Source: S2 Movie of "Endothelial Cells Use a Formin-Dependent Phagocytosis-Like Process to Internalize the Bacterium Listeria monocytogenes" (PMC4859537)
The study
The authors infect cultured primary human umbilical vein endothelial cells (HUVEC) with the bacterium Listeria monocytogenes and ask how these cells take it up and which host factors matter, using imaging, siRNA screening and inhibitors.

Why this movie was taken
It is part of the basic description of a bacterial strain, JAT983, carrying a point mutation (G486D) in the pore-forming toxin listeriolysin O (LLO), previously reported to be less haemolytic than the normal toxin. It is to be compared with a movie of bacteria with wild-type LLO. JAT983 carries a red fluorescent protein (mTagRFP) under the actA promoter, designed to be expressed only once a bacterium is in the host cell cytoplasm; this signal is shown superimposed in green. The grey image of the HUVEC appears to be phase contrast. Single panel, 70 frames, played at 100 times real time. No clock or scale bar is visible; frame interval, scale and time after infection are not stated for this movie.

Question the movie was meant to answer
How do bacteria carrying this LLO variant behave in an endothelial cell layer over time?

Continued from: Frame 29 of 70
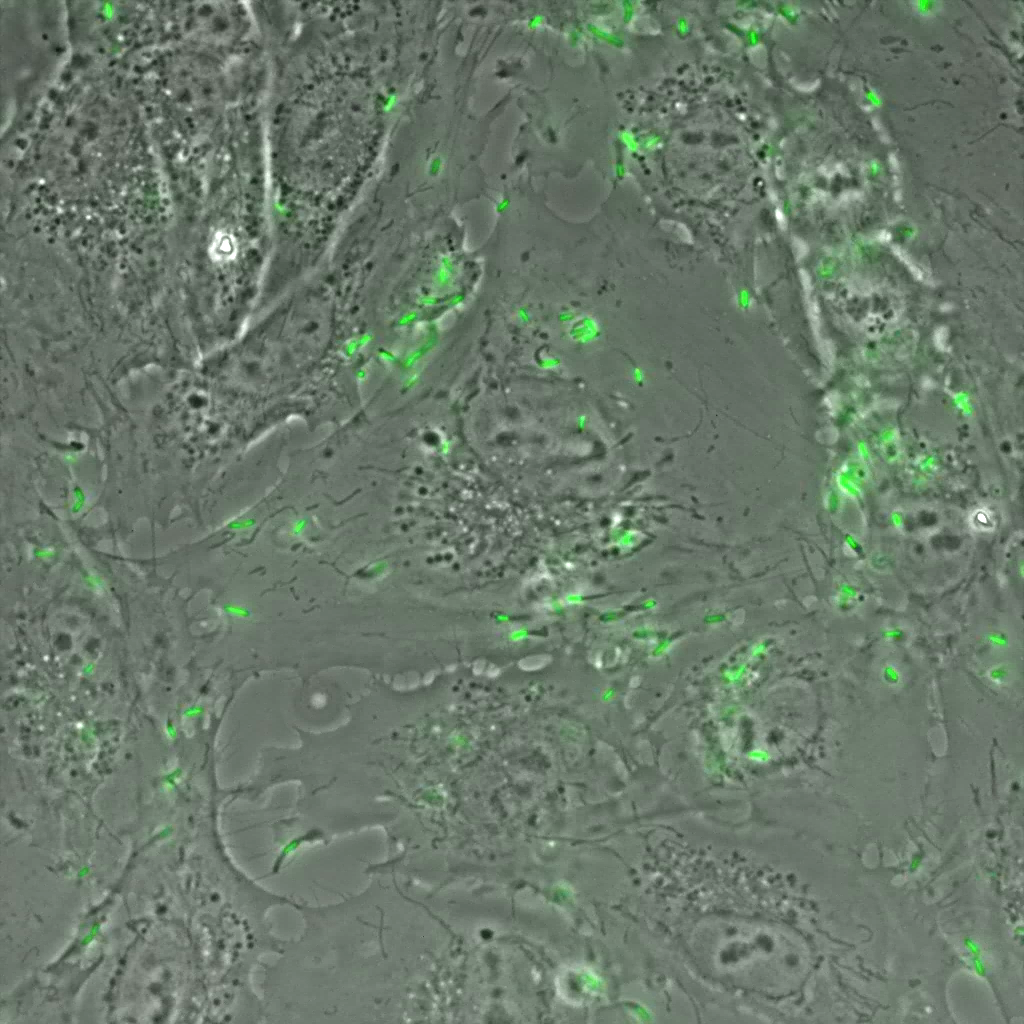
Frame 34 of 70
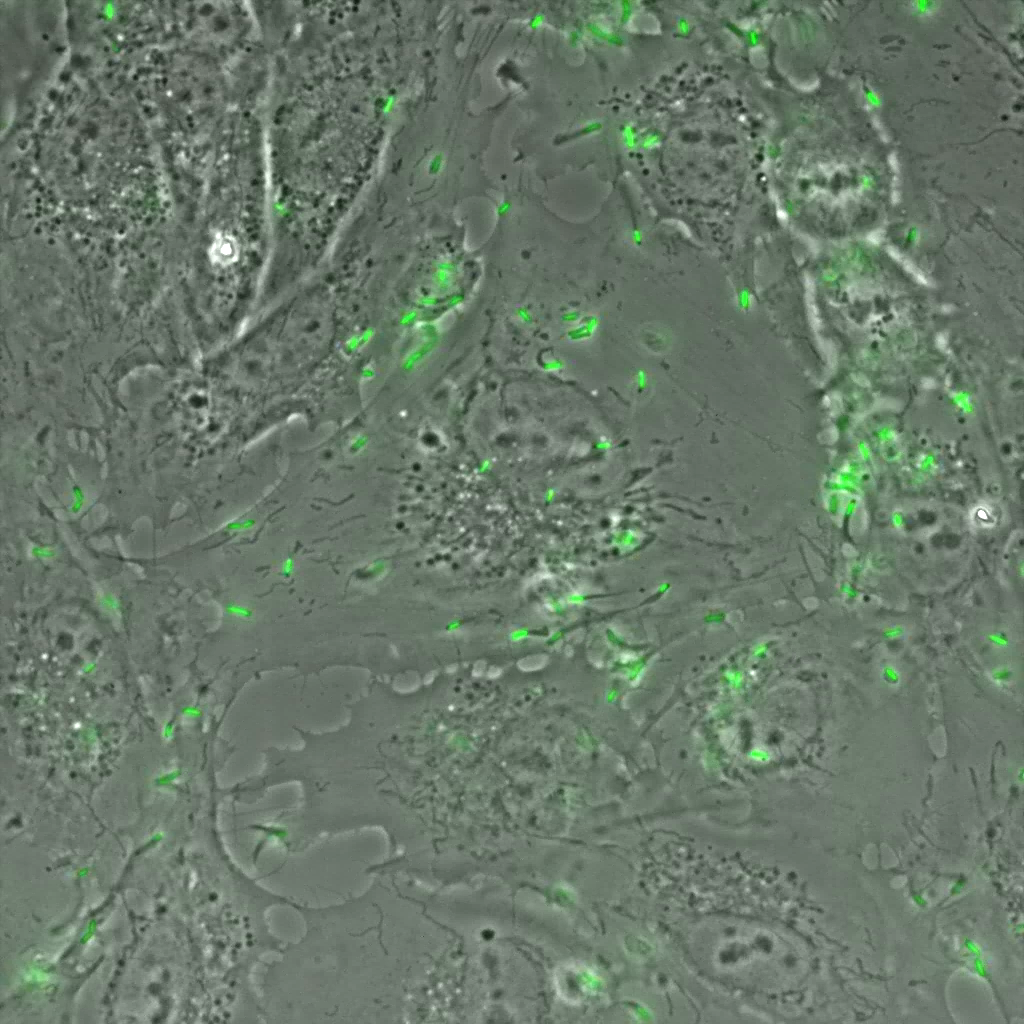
The compact cluster of LLO G486D bacteria loosens: one rod leaves to the right and the rest separate into distinct rods. This argues against a shared vacuole and for loose packing in cytosol. The departing rod bends downward behind the earlier leaver, which has now rounded the right side of the nucleus and turned inward over its lower margin, trailing actin.

The rod within the nuclear outline exits below into the perinuclear cytoplasm. The one beside the dark vesicle crosses the left part of the outline again, repeating its previous circle, so its course is probably set more by its own steadily curved propulsion than by the nucleus. Both fit travel over or under the nucleus.

Two new spread candidates appear. One rod leaves the crowded border on the left for the central cell, then blurs; another leaves the granular cell above for the open lamella, with a long tail behind. Overlap remains an alternative.

At upper right, the host cell narrows from both sides between its dark bars. Cytokinesis by an actomyosin ring is the likely reading, suggesting that infected cells here can still divide.

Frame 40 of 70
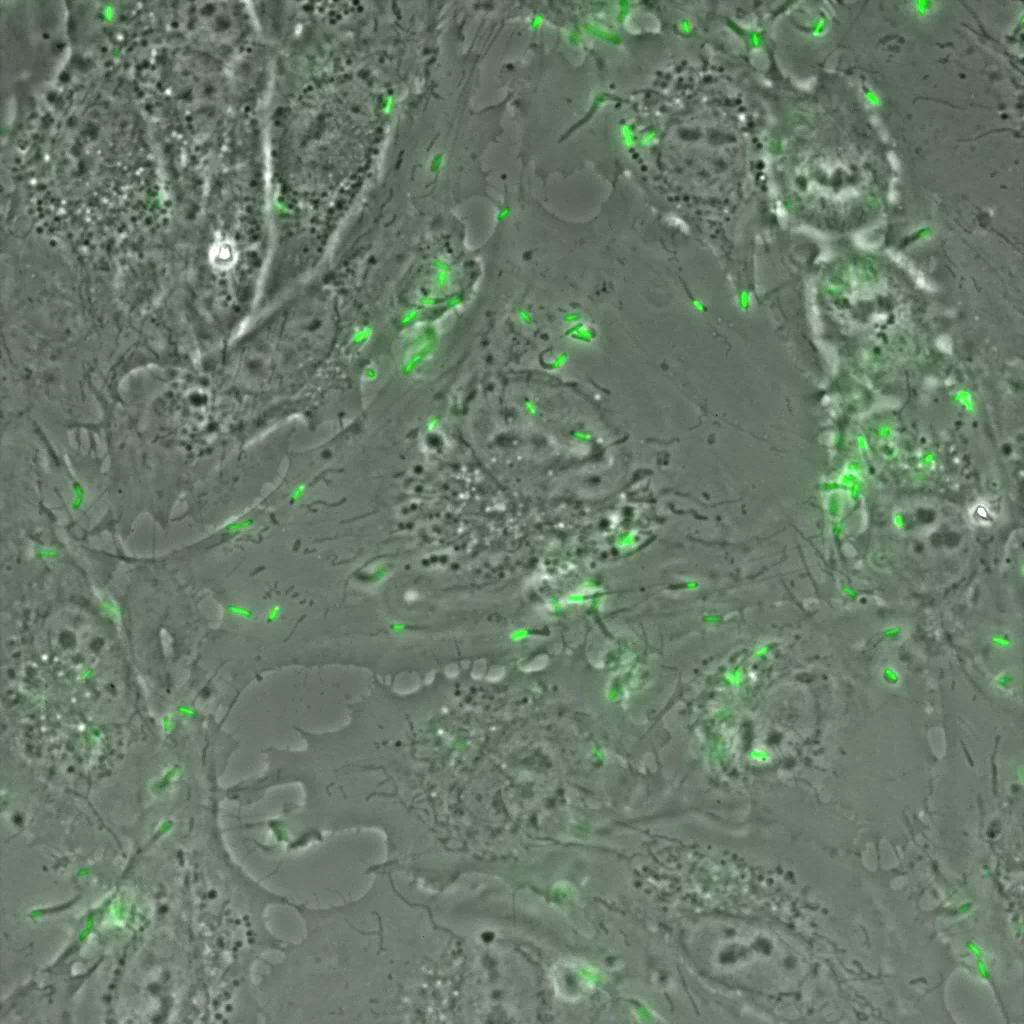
The LLO G486D bacteria still find enough host actin for long journeys, and several now trace similar curved paths past the central nucleus. The first leaver from the upper cluster crosses the nuclear outline from its right side, travelling smoothly and sharply toward the upper rim. The second curves in behind it, reaching almost the same place about five frames later. An earlier cluster-derived rod took a comparable loop, with the same sense of turn. A shared thin passage over or under the nucleus is possible, but steadily curved propulsion would give the same paths.

The rod beneath the nucleus goes out of focus among the granules and reappears at the dark vesicle, finishing a second small circle of its own there. Two circles side by side favour curved propulsion over a single nuclear channel.

The spread candidate from the left border sharpens and heads down into the left lamella, while the one from the upper granular cell crosses open lamella trailing a thin tail. Both move freely, but cell overlap still leaves transfer unproven.

At upper right, the two halves look more rounded and distinct across the constriction, strengthening the cytokinesis reading. Other host nuclei remain intact.

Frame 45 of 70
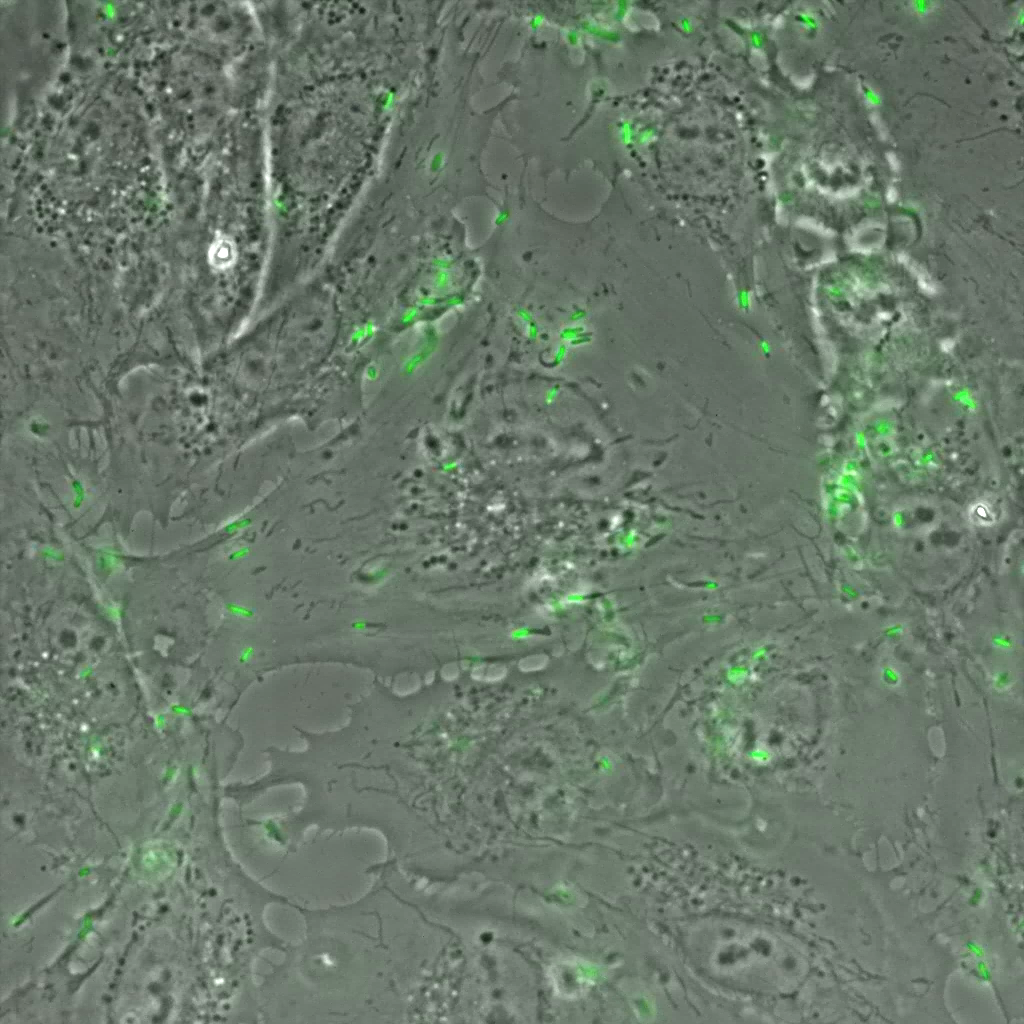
The LLO G486D bacteria are recirculating through one host cell: the first leaver from the upper cluster exits the nuclear outline at its upper rim, crosses the short gap and rejoins the cluster's left side, closing a loop around the right half of the nucleus. The second follows, but turns more tightly and is already curling to the right as it nears the rim. The two paths therefore differ, as individually curved propulsion would predict. The cluster regains at least one emigrant, so its changing size is a poor measure of growth.

The rod at the dark vesicle turns sharply and runs down beside the nucleus into the granules on a third small circle, leaving a dark streak above that is probably its old actin tail.

In the open lamella, the candidate from the upper granular cell passes that cell's tip and bends down with a curved tail, so its long travel continues without proving transfer.

At upper right, smooth rounded pockets open on both sides of the constriction, edged by the bright margins of the two halves. They are probably the clefts of a deepening furrow, though cortical blebs cannot be excluded; other nuclei look unchanged.

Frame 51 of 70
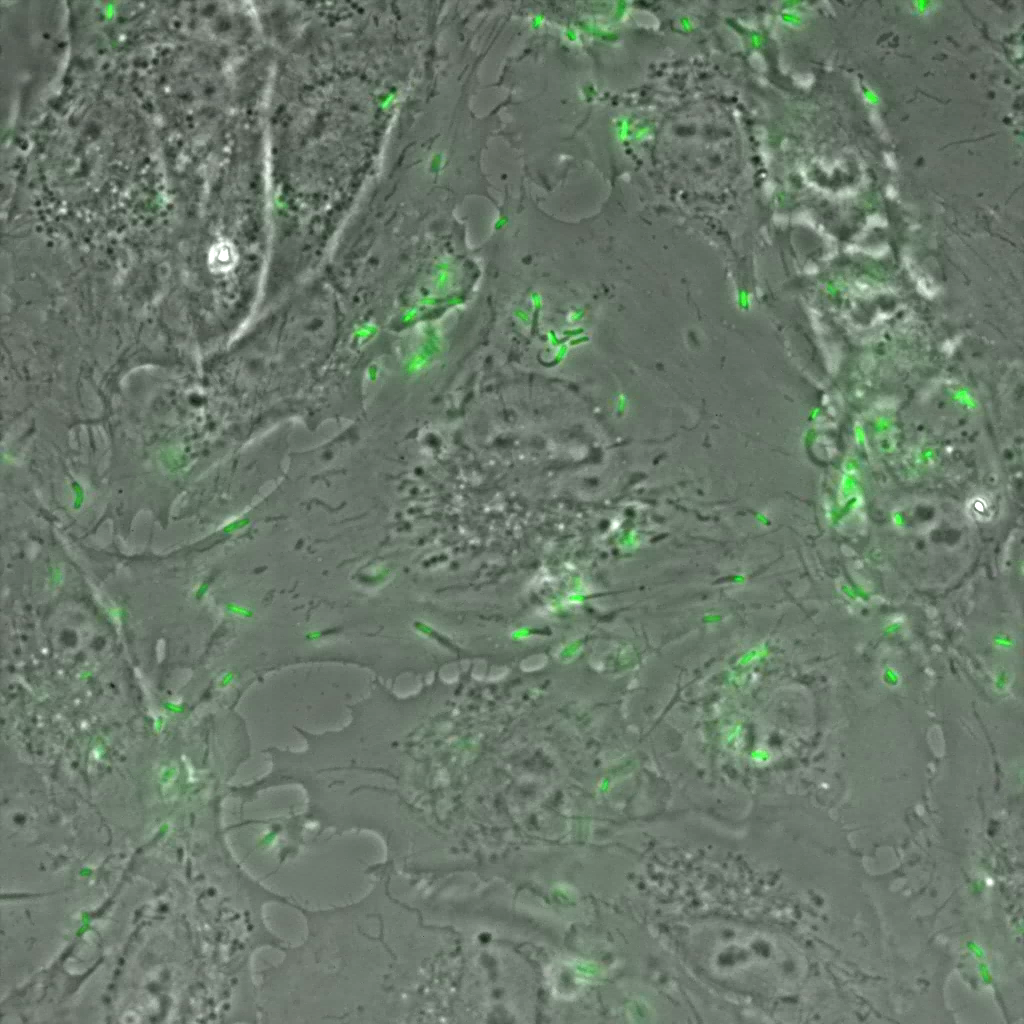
The LLO G486D bacteria keep circulating between open cytoplasm and host margins. The second loop-follower leaves the upper nuclear rim but does not rejoin the cluster: it passes just beneath it, bends right and heads down outside the nucleus again, a body length per frame, on a new circuit. Steadily curved propulsion explains this without any attraction to the cluster. Within the cluster another member, perhaps the first loop-closer, points upward with a straight tail beneath it.

The long-distance traveller reaches the thick cell's edge. Just below it, a second rod curls out from that edge with a strongly curved tail, as if turned by a rounded margin. Contact makes spread possible, but entry is not shown. In the lower lamella, two rods move left with tails behind them, while another advances right, so actin propulsion remains independently directed.

At the lower left, diffuse reporter-positive material shifts upward as a group. It is out of focus, perhaps bacteria carried in a detached host fragment above the layer.

In the dividing cell, the two clefts meet at a thin junction near frame 50, so furrow ingression is nearly complete; the opposed dark bars persist.

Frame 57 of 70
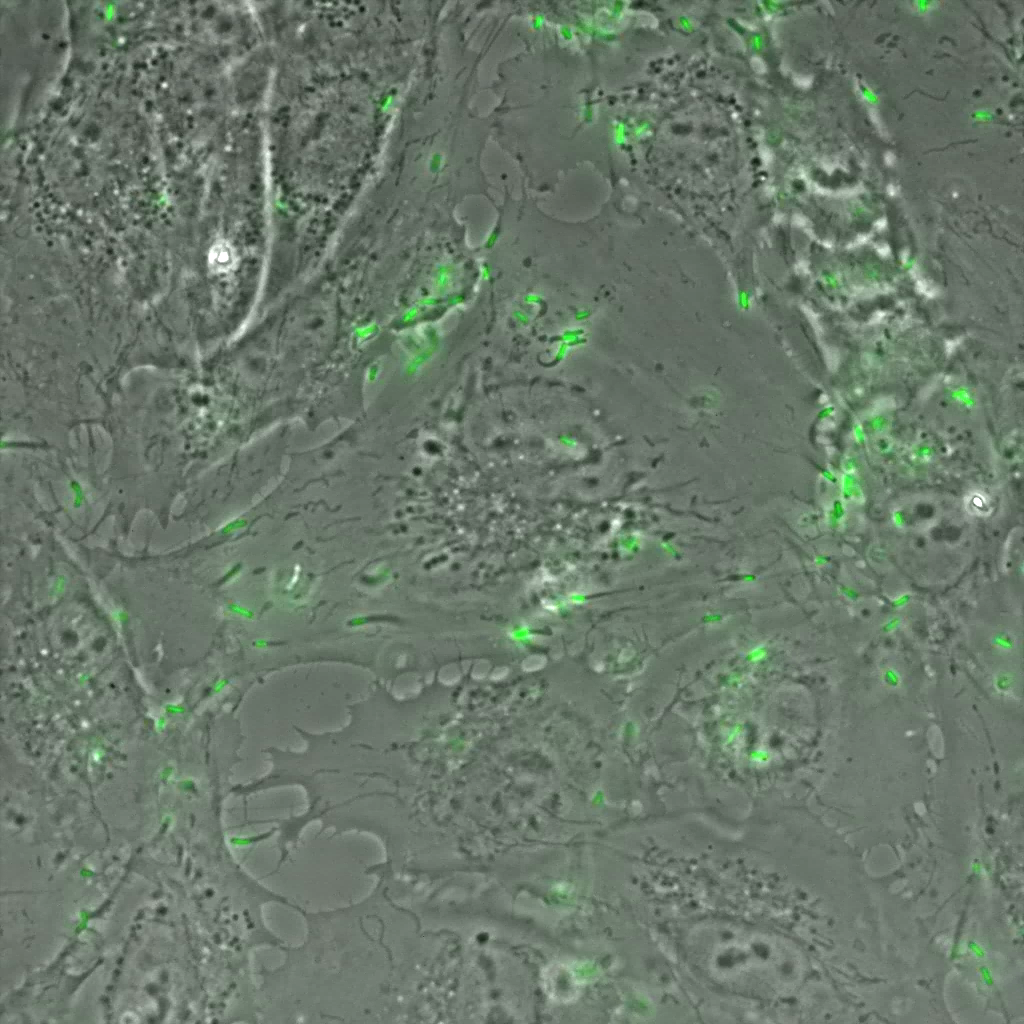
The LLO G486D bacteria still turn host actin into steady, independent propulsion. Two rods in the lower lamella glide left at nearly constant speed, less than a body length per frame. The longer-tailed one keeps a tail of similar length, so assembly at its rear probably roughly balances disassembly of older actin behind.

The second loop-follower re-enters the central nuclear outline from its upper right and stays sharp, repeating its own path of sixteen frames earlier. One bacterium making repeated laps needs only a persistent bend in its propulsion, though thin cytoplasm over or under the nucleus must let it pass. In the cluster, the upward-pointing rod swings round and its straight tail curls, suggesting growth against resistance. Below the nucleus, a rod joins a stalled neighbour, adding to a group by encounter rather than division.

The long-distance traveller rounds the pocket at the thick cell's edge and runs up against the bacteria packed there, a strong spread candidate without resolved membranes.

The diffuse reporter-positive material drifts across the lamella without a visible comet tail, supporting debris above the layer. In the dividing cell, the halves now press together along a single seam, as daughters do after furrowing; abscission cannot be judged.

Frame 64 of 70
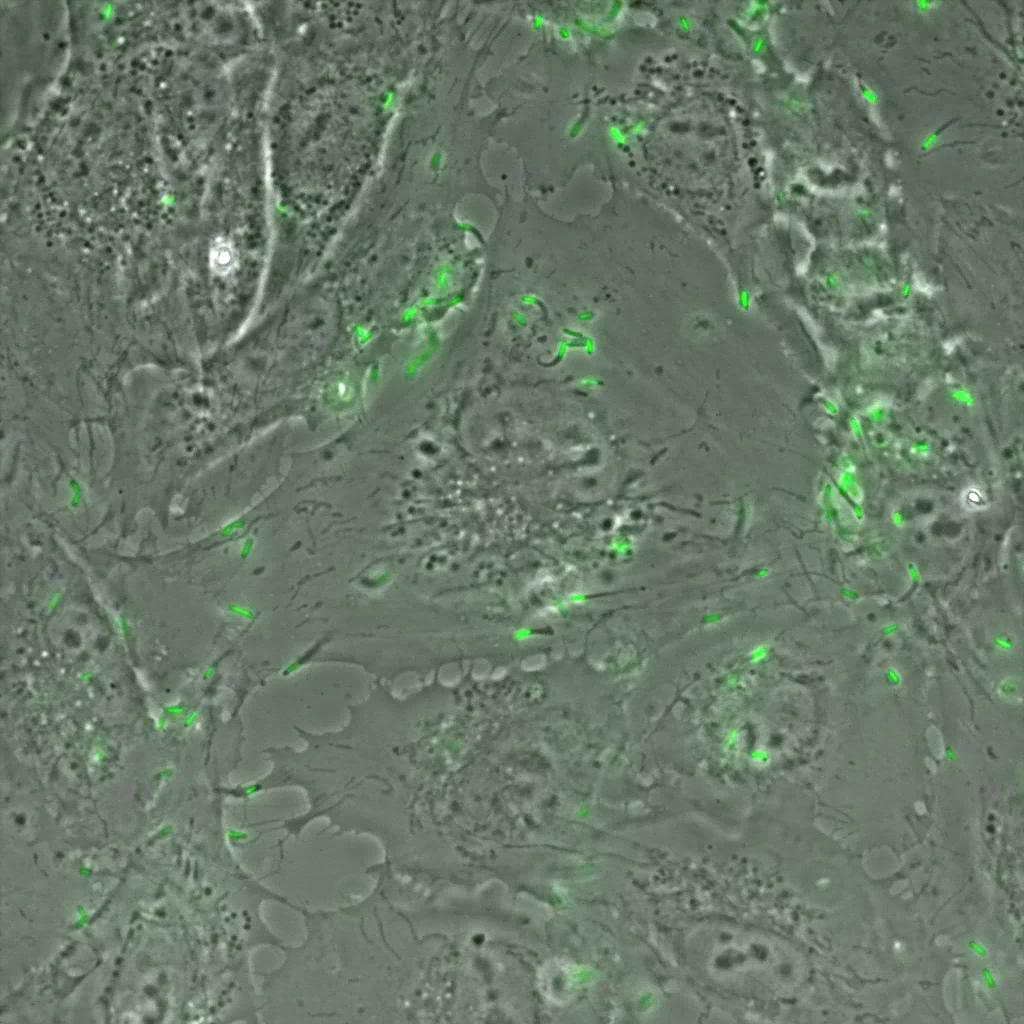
The second loop-follower, an LLO G486D rod, completes a second lap: inside the central nuclear outline it turns from lying across it to pointing upward, leaves by the upper rim, then swings parallel to that rim just below the cluster, as it did sixteen frames before. Repetition by one bacterium supports a built-in curve in its actin propulsion and says little about a route shared by many.

Actin propulsion also carries rods to host margins. The longer-tailed lamella rod glides down to the edge of a smooth, pale region, its straight tail intact. At the crowded border, another bends around a rounded pale bulge with a curved dark tail, suggesting the membrane confines and deflects it. At the thick cell's edge, a straight-tailed rod, probably the long-distance traveller, slides in among the resident bacteria. None shows a resolved protrusion or transfer.

The diffuse reporter-positive material travels faster than these rods, changing shape without a tail, and reaches the crowded border. That further supports loose bacteria or host debris tumbling above the layer.

In the dividing cell, the right cleft closes and the seam between the halves straightens, so the daughters probably spread back against each other. Other nuclei remain intact.

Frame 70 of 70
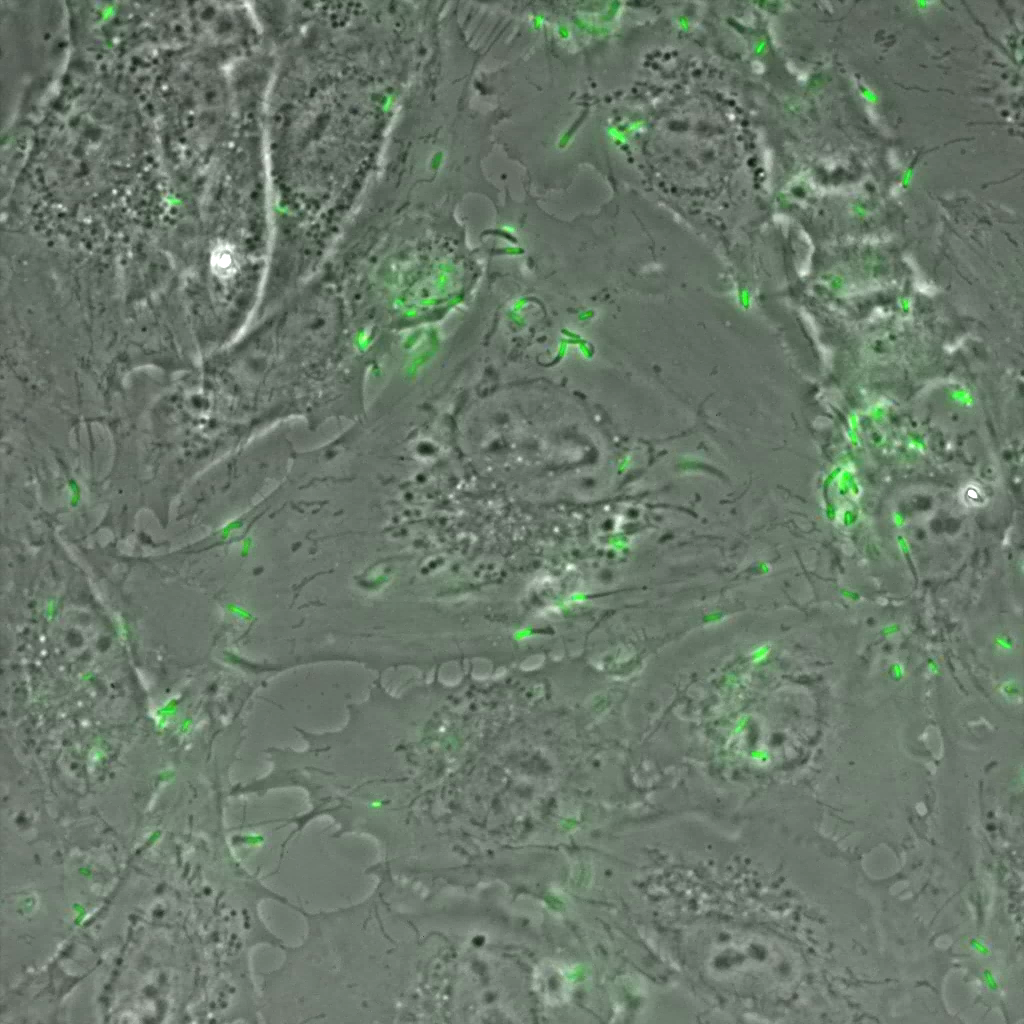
The LLO G486D bacteria are still propelled by host actin, and host edges deflect or channel them. At the crowded border, the rod bending around the pale bulge slips free. By the end, two neighbouring rods point into the central cell's lamella, one with a curved tail and one with a straight tail, both leading back to the border. This is a strong spread candidate, but without resolved membranes overlap remains possible.

The longer-tailed lamella rod turns along the edge of the smooth pale region, probably a gap between cells whose margin confines it. Another crosses the narrow cytoplasmic strand between two such regions and runs on into the lamella beyond.

The looping rod again passes beneath the cluster, turns down the nucleus's right side and begins yet another circuit. A blurred rod from lower right arcs toward the same side, trailing a long tail.

In the dividing cell, the seam between the two halves fades but persists and the dark bars stay apart; final separation is not resolved. Most other nuclei look unchanged. Within this movie, the toxin variant supports cytosolic access and sustained motility without widespread host destruction; a matched wild-type comparison must show whether that tolerance is distinctive.

